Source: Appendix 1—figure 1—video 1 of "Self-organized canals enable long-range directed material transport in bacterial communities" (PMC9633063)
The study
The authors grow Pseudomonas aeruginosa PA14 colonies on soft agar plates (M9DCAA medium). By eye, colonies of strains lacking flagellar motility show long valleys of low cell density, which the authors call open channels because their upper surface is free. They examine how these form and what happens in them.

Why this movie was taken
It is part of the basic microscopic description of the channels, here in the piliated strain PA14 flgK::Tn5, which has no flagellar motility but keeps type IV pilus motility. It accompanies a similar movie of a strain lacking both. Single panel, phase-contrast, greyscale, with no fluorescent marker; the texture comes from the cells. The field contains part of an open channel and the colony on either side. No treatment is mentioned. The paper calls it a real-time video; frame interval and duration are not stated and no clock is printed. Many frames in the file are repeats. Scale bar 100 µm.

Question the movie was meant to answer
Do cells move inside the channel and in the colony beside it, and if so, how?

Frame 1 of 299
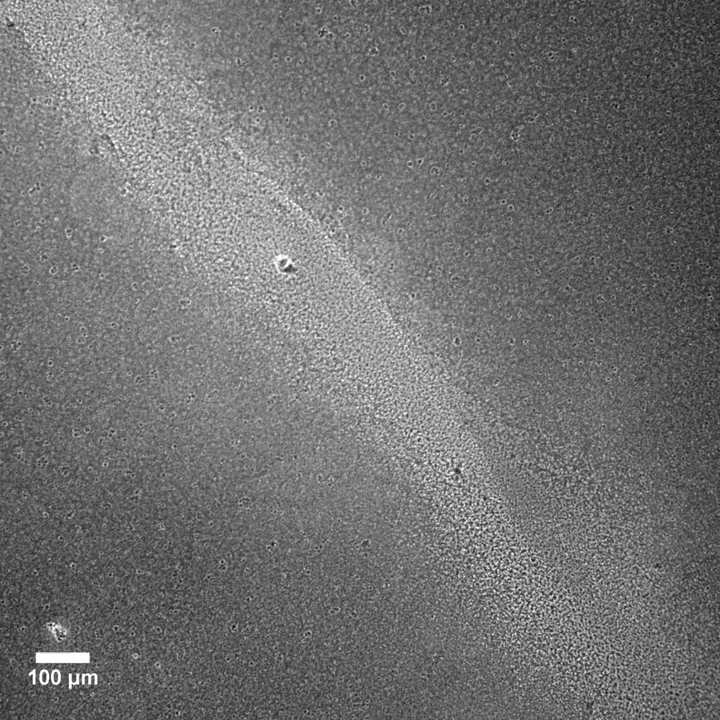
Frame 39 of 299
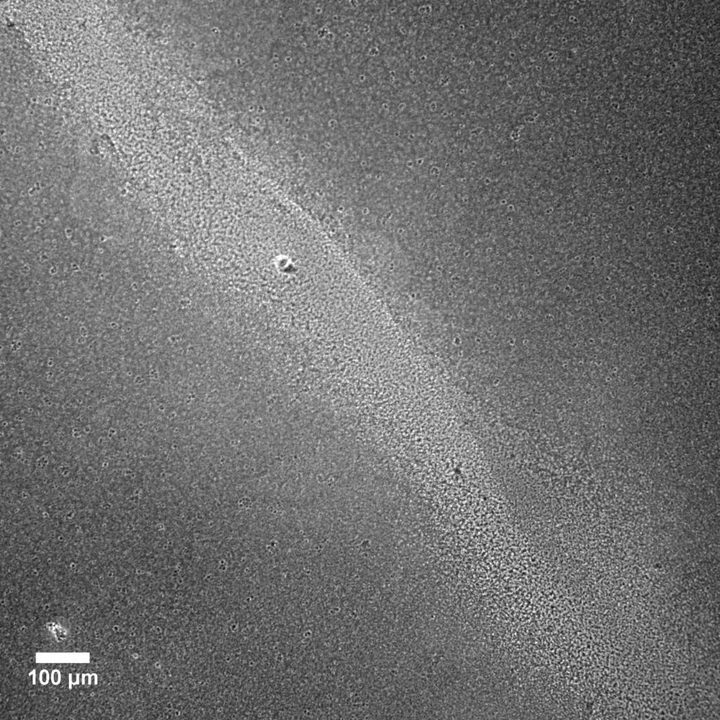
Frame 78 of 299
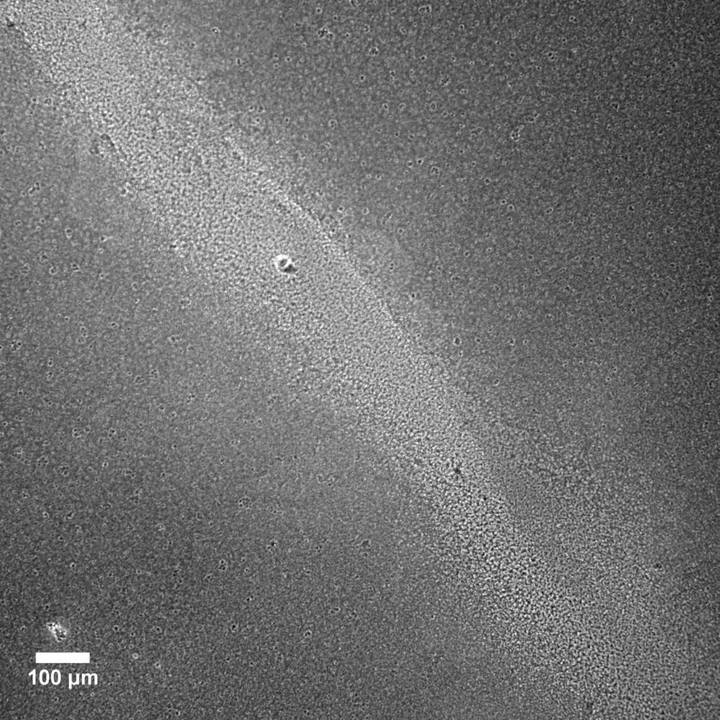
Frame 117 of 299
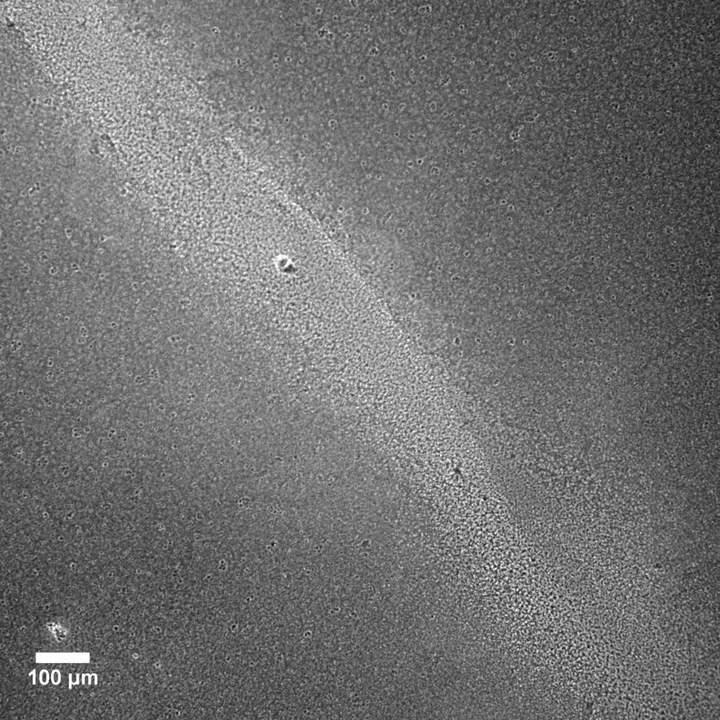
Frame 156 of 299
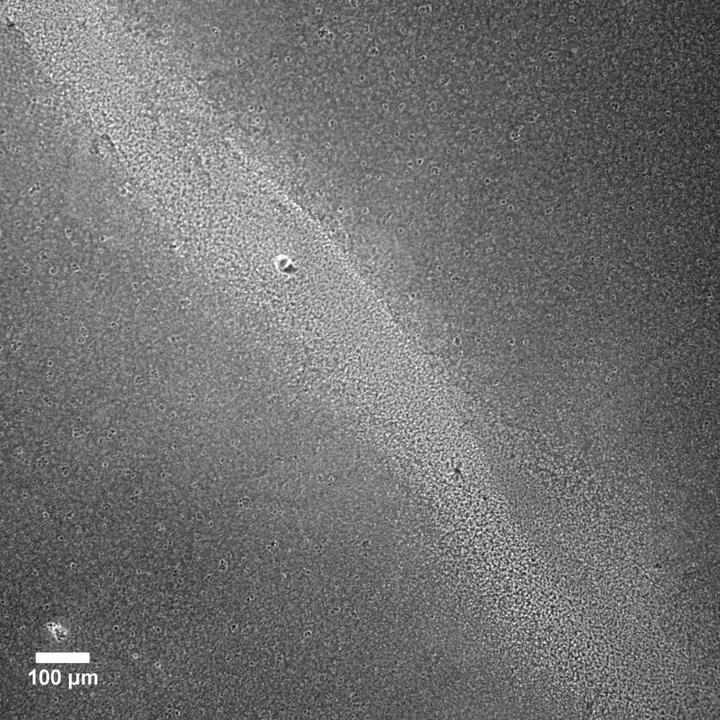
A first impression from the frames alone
Cells without flagella stream steadily in one direction between fixed banks of the same genotype. Seen: in every interval the channel grains advance the same way along the channel, about 3 µm per distinct image in the wide middle and 5 to 8 µm in faster strands, with no lasting slowdown. Bank patches shift by half a micrometre at most. Established: twitching in other work is only about 0.01 to 3 µm/s, and pili acting independently should not give one shared direction. Inference: liquid carries the cells, and its drive must be continuous, because viscous drag would quickly damp a brief disturbance. If each held image is 0.1 s, as in the study's 10-frames-per-second recording, the speed is about 30 µm/s or more. A colony that cannot swim would then have a sustained transport route.

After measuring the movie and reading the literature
Fluid carries non-swimming bacteria one way through channels
In one movie of a colony of bacteria that cannot swim, the texture inside an open channel streams steadily one way between nearly still banks; the authors themselves report this and trace the flow to a soap-like substance the bacteria secrete.

First, the limits. This is one channel in one movie, with no tracer, stated interval or manipulation, so the clip shows motion but cannot show its cause.

The motion itself is certain. After straightening the channel, 102 of 147 strips across channel and banks move towards the lower right, none moves back, and 45 are still; at six sites in the channel 94 of 95 intervals run forward. The single zero falls at the same place everywhere, where the repeat pattern is interrupted, so probably one image is held twice; my first version placed it wrongly. Shuffled images lose the signal and an injected shift is recovered. One-image steps give about 3 µm in the wide middle and 4 to 8 µm in faster strands, as the first reader said; bank grain shifts less than a tenth of a micrometre in all. Longer steps do not always agree: peak speeds drop by up to half or more in places, probably because slow and fast layers overlap. Direction is firm; speed is good to about twofold.

The interval is inferred. The vesicle movie, stated as 10 frames per second, has the same threefold repeats. At 0.1 s, the middle runs near 30 µm/s, within what the paper reports.

Liquid transport is the best reading. The strain without pili or flagella streams too, all 654 moving windows one way, and vesicles, which cannot propel themselves, move one way in 38 of 38 windows. The drive was tested by the authors, not by this clip: the rhlA mutant has no channels, injected rhamnolipid restores them, and an opposing surfactant gradient stops flow. We only watched the channel vanish in that last movie. Humidity matters, so drying or handling could still modulate this flow.

The paper already says all of this. Appendix 1-figure 1A is this field with the same arrows, the text says that fluid carries the cells and that pili do not, and Figure 3E plots speeds. The nearest other system, the M. smegmatis channel, differs in structure and drive.

One small thing qualifies 'fixed banks'. Thin curved edges creep across the still grain, three of them by 25 to 33 µm. They could be liquid spilling sideways, but only six of nine edge regions move away from the channel, and a drying meniscus would do as well. We did not find them mentioned. Dye in the channel, or height imaging, would decide. The finding is true and already published.

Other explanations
1. Twitching by pili (under 1%). For: the strain has pili. Against: the strain without pili streams (654 of 654 moving windows one way); inferred speeds exceed the few µm/s the paper gives for pili.
2. Stage drift or focus change (under 1%). Against: bank blocks shift 0.08 µm or less.
3. Osmotic flow (about 4%). Against: the authors argue it must run towards the centre, while average flow goes to the edge. Not testable here: the field does not show where the centre lies.
4. Evaporation, drying or plate tilt as main drive (about 11%). For: humidity matters, and edges creep across the banks. Against: lower humidity disrupts flow, rhlA mutants lack it and a surfactant counter-gradient stops it. Tilt and handling are untested for this clip.
5. Pressure from the banks or a one-off squeeze (about 4%). Against: bank grain is still and there is no general decay; but 10 s is too short to exclude slow decay.

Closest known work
Nearest: PMC9633063 (source, opened). Same movie, claim and mechanism; only our numbers for this clip and the bank edges are left over. 
PMC9629828 (opened): Insight restating the result.
PMC6470179 (opened): long-range colony flow at about 30 µm/s, driven by flagella.
PMC12568390 (opened): M. smegmatis channels of freely flowing suspension with nothing moving outside; under a pellicle, moved by rocking, explained by fluid expansion.
PMC12632270 (opened): migration without flagella by osmotic fluid flow; inhibited by surfactant, no channel.
PMC10327653 (opened): Marangoni and pressure models and surfactant layers in P. aeruginosa swarms; no channel flow.
PMC4613199 (opened): bead-tracked flow of about 6.7 µm/s in B. subtilis swarms, with vortices.

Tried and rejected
Window velocimetry on raw images was dominated by the static background; subtracting the time mean helped, and straightening the channel helped more. First pass on the strain without pili and the tip found almost nothing (8 of 693 and 5 of 441 windows) because the 0.5 px threshold was too high for fine frame sampling; at 0.08 px flow was clear. My statement that the zero interval was the first image pair was wrong; it is index 83. Bank strips were first taken for side streams, but they are moving edges. 'All edges spread away from the channel' was rejected: 6 of 9 do. Speeds from longer steps disagree at several sites and are reported as a limit. The front position for one further edge was unstable and is not used.

